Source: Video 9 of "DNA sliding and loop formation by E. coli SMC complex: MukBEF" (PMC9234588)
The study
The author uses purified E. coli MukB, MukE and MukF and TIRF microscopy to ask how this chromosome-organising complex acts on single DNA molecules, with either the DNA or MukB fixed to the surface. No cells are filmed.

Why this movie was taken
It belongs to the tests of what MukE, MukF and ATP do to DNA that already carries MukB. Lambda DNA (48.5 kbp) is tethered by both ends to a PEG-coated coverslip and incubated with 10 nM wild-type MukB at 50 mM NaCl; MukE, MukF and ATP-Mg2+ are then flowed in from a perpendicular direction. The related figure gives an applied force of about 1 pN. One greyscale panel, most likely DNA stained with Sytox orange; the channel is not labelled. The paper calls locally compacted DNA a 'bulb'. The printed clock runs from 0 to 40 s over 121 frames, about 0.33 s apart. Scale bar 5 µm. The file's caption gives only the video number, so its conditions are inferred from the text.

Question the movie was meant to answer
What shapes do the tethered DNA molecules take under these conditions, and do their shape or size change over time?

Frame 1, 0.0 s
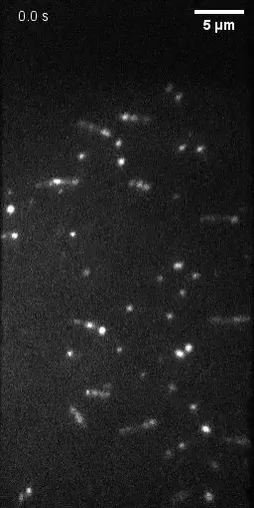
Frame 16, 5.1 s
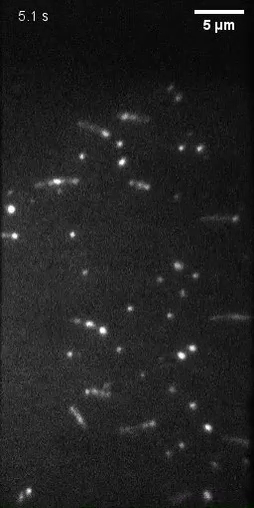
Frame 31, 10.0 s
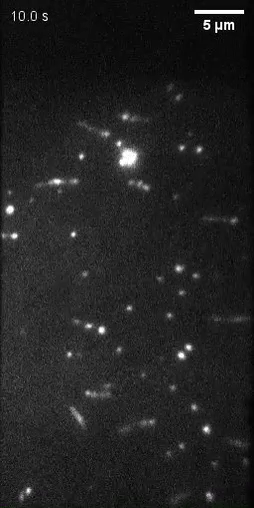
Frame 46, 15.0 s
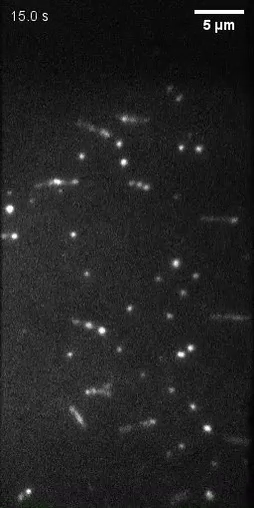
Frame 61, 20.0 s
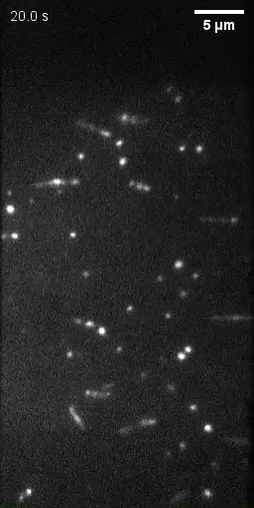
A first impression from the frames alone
Dense DNA sits mostly at the same end of the tethers, the end toward which free DNA drifts. Seen: the slender tether, the two-bulb molecule, the dim tether with an end bead near the far edge, the lower tether with a brighter end and the short molecule at the entry edge all have their densest DNA at the end facing the aggregate's exit side. The mid-tether-bulb molecule also has its second bead at that end. The clear exception is the tether beside the slender one, whose bulb is at the opposite end. Inference: the bias could come from flow during tethering, which would pile slack or MukB–DNA at the downstream anchor, from residual axial flow, or from DNA sequence polarity if attachment is oriented. The notes list bulb positions but not this shared polarity. The sample is small, so chance is possible.

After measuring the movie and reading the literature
Weak, unproven lean of DNA clumps to one end
In this one field of surface-held DNA molecules the dense clumps lean slightly toward the end that drifting DNA moves to (7 of 12 by one score, 9-10 of 12 by another), too few to exclude chance, and slow flow carrying this class of protein downstream is an already-known reason to expect such a lean.

The test this claim needs, many fields with known flow direction or one marked DNA end, cannot be run on these movies. What can be counted is one field of 12 tethers.

When an SMC protein compacts DNA held at both ends, dense 'bulbs' form along it. The reader saw bulbs mostly at the right end, toward which loose DNA drifts. The drift is real, about 5 um/s, and the named bulbs are as described and stable. But the reader omitted a left-heavy comb-shaped tether and two weakly left-heavy ones. Over all 12, 7 are right-heavy and 5 are not (p=0.77); clear cases split 4:2, and a sign-flip test gives p=0.31. Segmentation speaks the other way: 9-10 of 12 right, with p=0.03-0.055 at three of four thresholds and 0.18 at the fourth. The lean is therefore present but depends on scoring, and chance is not excluded.

Neither of two other fields confirms it. At 10 nM MukB the lower end is denser in 6 of 9, later 7 of 9 (p=0.18); at 100 nM the split is 3:2 with one balanced. Their flow direction is unknown. Pooled, p=0.36.

A side result: in the 10 nM movie early asymmetry ranks molecules as later asymmetry does (rho 0.75-0.92, n=9). Growth from an initial dense spot is one inferred reading; early-bound protein or fixed geometry are others.

Cause is untested. Sequence is unlikely because both DNA ends carry biotin (inference). Flow is plausible since DNA and MukB were introduced slowly, although compaction was watched without flow. Background is nearly flat along tethers.

The paper reports 83/240 bulbs as polar without asking which pole (Fig. 2G). The nearest paper shows B. subtilis SMC biased downstream on flow-stretched lambda DNA, with flow-biased sliding and low downstream tension as reasons. Only a possible MukB version on doubly held DNA would be new, and it is unproven.

The stated conditions are probably wrong: the supplementary list and matched files suggest file numbers run two ahead, making this the MukB-EQ/MukB-DA compaction movie. The straight tethers fit, but this is inferred.

Verdict: a weak lean in one field, most likely scatter, and of a kind already known if real.

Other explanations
1. Genuine flow bias during tethering or slow MukB loading, about 32%. For: segmentation lean; drift runs along the tether axis; Methods give 1-2 ul/min for DNA and 1 ul/min for MukB; B. subtilis SMC is biased downstream. Against: comb and neighbour tethers firmly opposite; hand-drawn score not significant; no confirmation in 2 other fields. Flow during this recording need not be the flow when bulbs formed; the text says MukB compaction was watched without flow.

2. Bright ends that are neighbouring collapsed DNAs or anchors, about 6%. For: many round spots; edge pair very short. Against: most end bulbs lie on a continuous line.

3. Lambda sequence polarity, about 3%. DNA is 'double biotin-labelled', so if both ends bind equally, sequence cannot give one shared polarity (inference); MukB is fairly even along stretched DNA.

4. Illumination gradient, about 1%: background nearly flat along six tethers; excitation itself was not measured.

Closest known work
PMC4725763 (opened, passages; Nat Commun 2016): nearest. On flow-stretched lambda DNA, B. subtilis SMC moves with a flow bias toward the free end, static molecules are weighted to the downstream half, clusters are 'somewhat biased towards the free end', and bridging proteins compact first where tension is lowest. Same: SMC, lambda DNA, downstream bias. Differs: one end free, strong flow, other species. Left as new: only a possible, unproven bias for E. coli MukB on DNA held at both ends.

PMC6301789 (opened, passages): flowed DNA binds one end, stretches, then binds the other; one end was dye-marked for orientation. Same geometry and dye; differs: supercoils, no SMC.

PMC13539107 (opened, passages): eukaryotic SMC clusters on doubly tethered lambda DNA; no end polarity in the passages read.

PMC9234588 (source): polar fraction only.

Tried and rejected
Background gradient: nearly flat along tethers. Repeated frames: none. Momentary fluctuation: signs stable across blocks. Reader's selection: adding every visible tether shrinks the excess to 7:5, but segmentation keeps it, so the claim is not refuted. Drawn-end error: 2 px jitter leaves 6-9 of 12 right; the slender, two-bulb, dim and lower tethers stay right and the neighbour and comb stay left in at least 97% of draws. Flow direction in mmc5 and mmc6: no clear drifting object. The score finds visible cases in both directions, +0.48 and -0.40. Not possible here: flow reversal, marked ends, fields with recorded flow.

